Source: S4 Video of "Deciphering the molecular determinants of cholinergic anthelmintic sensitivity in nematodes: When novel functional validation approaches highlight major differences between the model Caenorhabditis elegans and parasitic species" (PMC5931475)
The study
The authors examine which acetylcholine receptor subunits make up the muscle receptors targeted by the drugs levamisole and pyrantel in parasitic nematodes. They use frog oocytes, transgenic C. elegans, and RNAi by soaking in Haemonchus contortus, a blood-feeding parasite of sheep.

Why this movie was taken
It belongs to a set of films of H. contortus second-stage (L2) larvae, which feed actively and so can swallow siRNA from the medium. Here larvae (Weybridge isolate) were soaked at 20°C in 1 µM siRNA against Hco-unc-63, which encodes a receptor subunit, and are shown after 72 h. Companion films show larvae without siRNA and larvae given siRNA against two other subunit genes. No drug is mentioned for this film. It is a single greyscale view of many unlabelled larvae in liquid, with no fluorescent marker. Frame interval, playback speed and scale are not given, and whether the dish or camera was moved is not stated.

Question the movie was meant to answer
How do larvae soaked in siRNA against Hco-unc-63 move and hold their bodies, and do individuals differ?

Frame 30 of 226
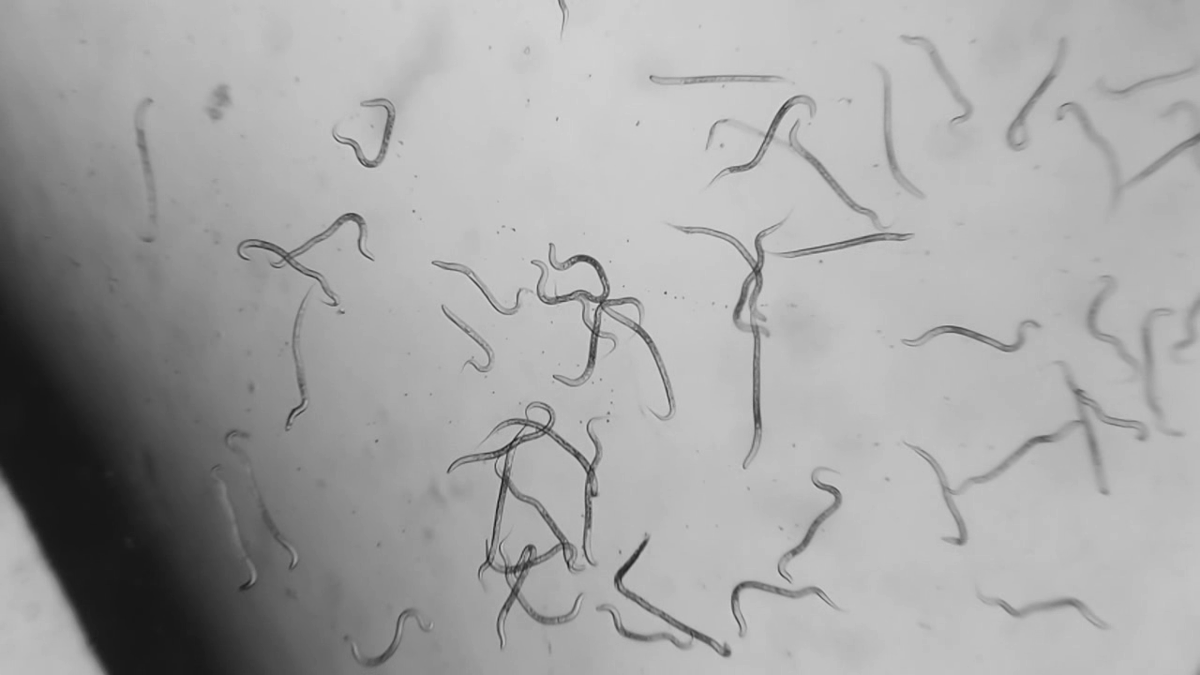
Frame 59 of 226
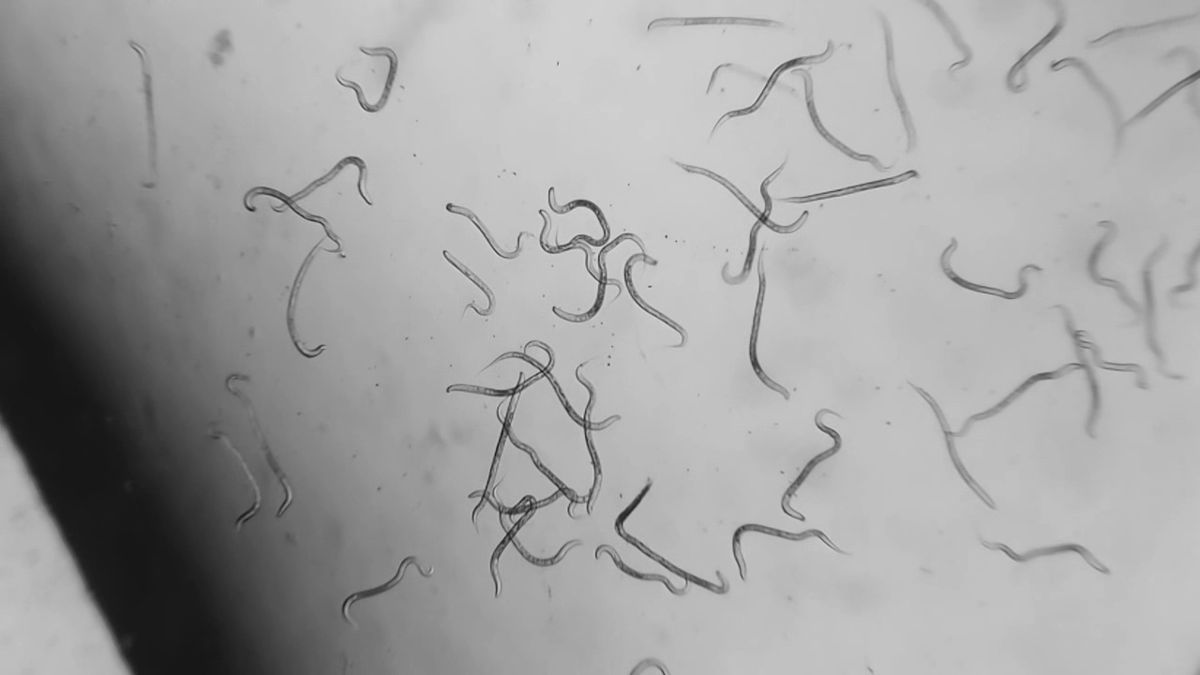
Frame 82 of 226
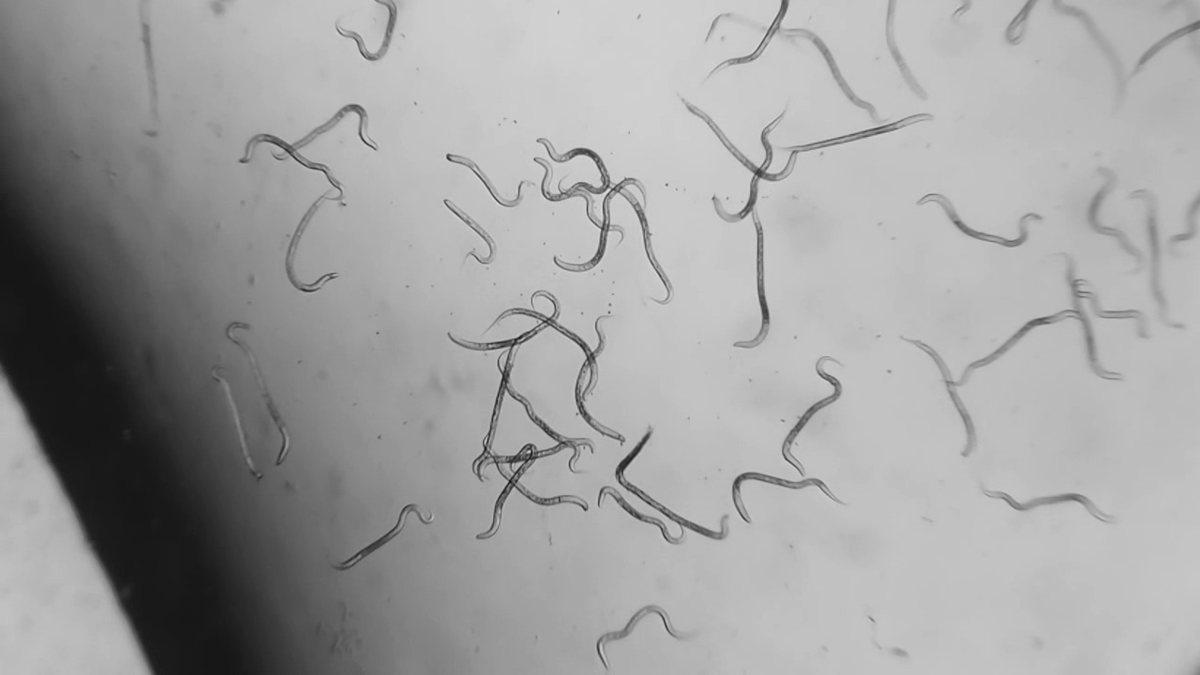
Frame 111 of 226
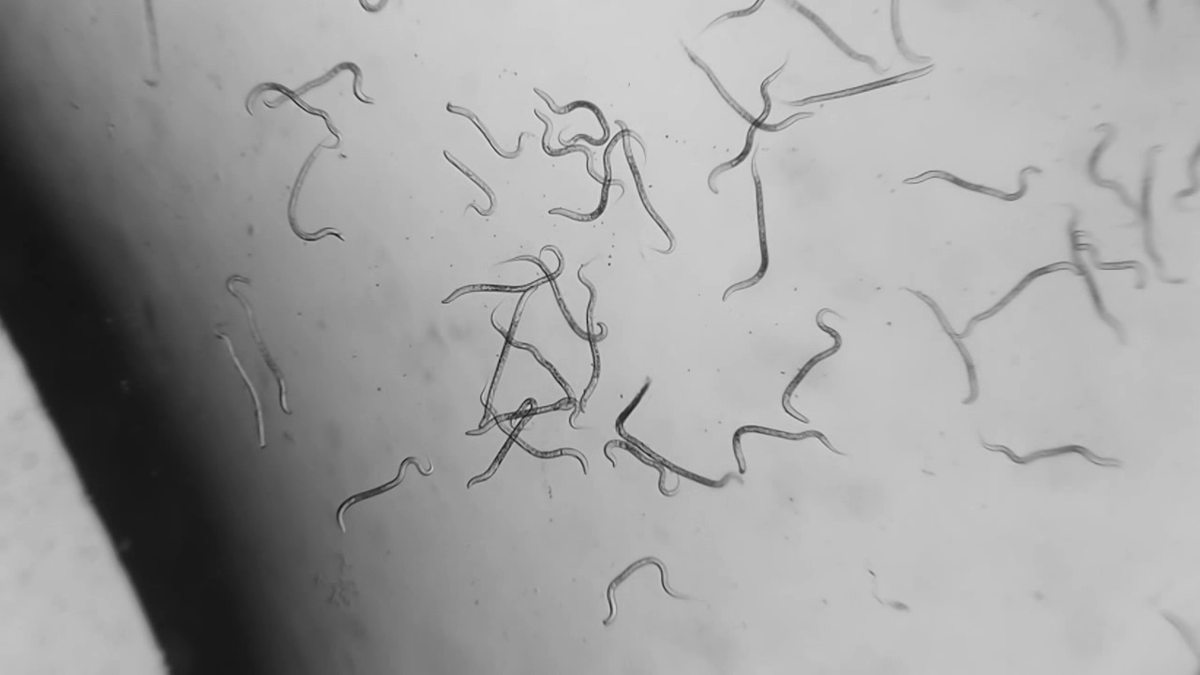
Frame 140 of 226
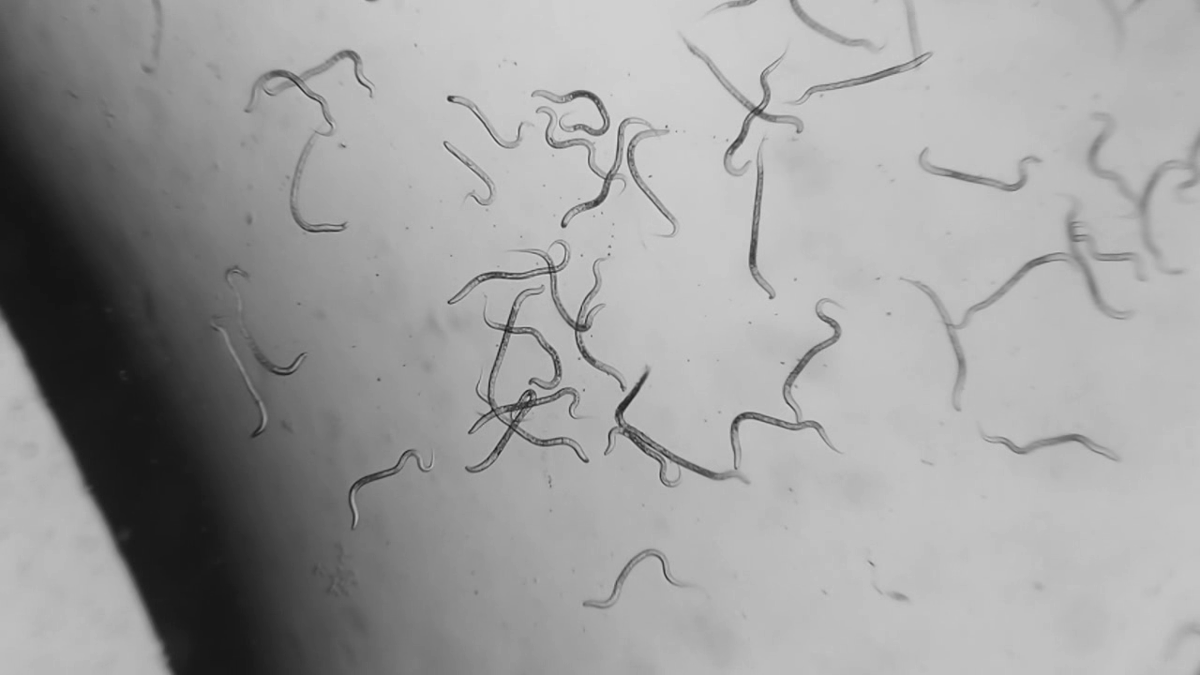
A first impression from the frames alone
One treated larva flips its end much faster than its neighbours, near the tempo noted for untreated larvae. In sheets spaced about 6 frames apart, the lower end points to one side near frames 30, 52, 71 and 84, and to the other near 46, 58-65, 78 and 97-103. That is a cycle of very roughly 20-30 frames, and it appears slower later (sides near 136, 155-161, 168, 181-187, 200, 213-219). The bottom-left larva takes about 55 frames, and the right-hand U/arch larva about 100. The notes treat slow bending as general and list this pair only for its persistent contact. Inference: some larvae may have escaped knockdown or may differ in arousal, which would make the population mixed rather than uniformly slowed. The sampling is close to the half-cycle, so aliasing is possible.

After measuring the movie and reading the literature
One treated worm flexes at near-untreated tempo
In one film of parasite larvae given RNA against a muscle receptor, 2 of about 14 tracked larvae swing one end about as fast as untreated larvae, and the one followed throughout does so for a few cycles and then slows.

Whether this larva escaped knockdown cannot be tested from the film: no transcript was measured in single larvae, and acquisition rate is unstated. What can be tested is the movement.

UNC-63, a muscle acetylcholine receptor subunit, was silenced in Haemonchus larvae. The first reader picked out one larva whose free end seemed to flip quickly, from every sixth frame. The flipping is real. With drift removed and every frame tracked, the end swings left at frames 18, 31, 50, 67 and 84, then only at 124, 169 and 197. Frames 10-95 give an 18-frame cycle with multiples; later frames give no stable short cycle. Aliasing, drift and crossing do not explain it.

It is not unique. Two of about 14 larval objects are fast; the second lies at upper right and was followed for 93 frames. The slow neighbours are as described, near 55 and 100 frames. Two of three control tracks bend every 19-26 frames; the third shows no reversal. Seven of nine acr-8 larvae, a treatment the paper calls normal, make 2-3.8 cycles per 100 frames, two of nine far fewer. None of 14 unc-38 larvae exceeds 1.4, so a fast exception did not repeat there.

The interpretation is half right. Differing tempo within this film is seen, and the paper already implies a mixed response: uncoordinated movement in 'at least 50%' of larvae and about 29% less migration (Fig 5F). Its cause is untested. The larva slows during the film, and its other half turns 14-19 degrees while the active end sweeps 134. Partial knockdown, a bout of arousal, or pinning by its partner could each give this. Slow individuals in the acr-8 film show that tempo varies without the unc-63 treatment too.

One-ended bending appears commoner in unc-63 than in acr-8 larvae (median end ratio 0.15 against 0.45, n=5 and 8, p=0.03 uncorrected). Unc-38 larvae overlap both (0.10-0.70), and the two bending controls are only 0.33-0.38, so this supports the separate loss of tempo and spread only weakly.

Variable silencing in parasitic nematodes is known (PMC4563943), as is episodic swimming in C. elegans (PMC2834598). What is left as new is one larva's measured tempo and slowing against its neighbours. Isolated larvae with the head marked, filmed longer at a known rate, with unc-63 transcript measured in each, would decide.

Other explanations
Probabilities overlap. 
1) Arousal or episodic movement, unrelated to silencing, about 30%. For: a bout then slowing in the same larva; slow larvae also in S5; swimming and quiescence alternate in C. elegans (PMC2834598). Against: two control tracks keep tempo, but for only 80-90 frames, too short to exclude it. 
2) Rhythm kept at one end while the rest is weak, about 10%. For: passive other half; minor/major end amplitude median 0.15 in unc-63 (n=5) against 0.45 in acr-8 (n=8), p=0.03 uncorrected. Against: affected unc-38 larvae overlap widely (n=13, 0.10-0.70, median 0.26); the two bending controls are only 0.33-0.38, below the acr-8 median; 2 of 8 acr-8 larvae are <=0.20; other unc-63 larvae are slow at the active end too; head identity not established. 
3) Contact with its partner pins the upper half: about 20% for the passive half, <5% for the tempo (the second fast larva has no obvious anchor; contact persists while the tempo slows). 
4) Aliasing, drift, defocus or crossing: <2% after every-frame stabilised tracking. 
5) Different acquisition rates: not excluded. Frame counts are all 25n+1, which suggests a common export rate only. Within-film contrasts are unaffected; comparisons with S2, S3 and S5 depend on it.

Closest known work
Nearest: PMC5931475 (source, opened): states the mixed response as a minimum fraction; gives no individual tempo. PMC4563943 (opened): describes earlier hypervariable silencing in parasitic nematodes including H. contortus, dependent on target and delivery; no single-larva movement. PMC2834598 (opened): alternating swimming and quiescence in C. elegans; no parasite or siRNA. PMC3009605 and PMC7105803: abstracts only; inconsistent or diverse RNAi responses. Left as new: only the measured tempo and slowing of one larva, and the contrast with its neighbours.

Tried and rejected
Aliasing (rejected: 18-frame autocorrelation with multiples), drift (stabilised), partner crossing (contact lies above the tracked arm), uniqueness (rejected: a second fast larva). Partner-template alignment drifted to its search limit and was not used. First parallel segmentation returned nothing, redone. First control segmentation unusable; the second gave two bending tracks that agree with bending visible by eye, and one without reversals. The unc-63 v acr-8 rate test (p=0.004) included the probable well edge and a probable pair among its nine unc-63 tracks; without these two zeros a hand normal approximation gives p about 0.01, not rerun. unc-38 v acr-8: p=0.006. S3 and S5 analysed for their first 292 and 300 frames. The target's amplitude ratio uses a different angle measure from the automatic tracks, so it is not directly comparable with their medians. Isolated larvae are oversampled.

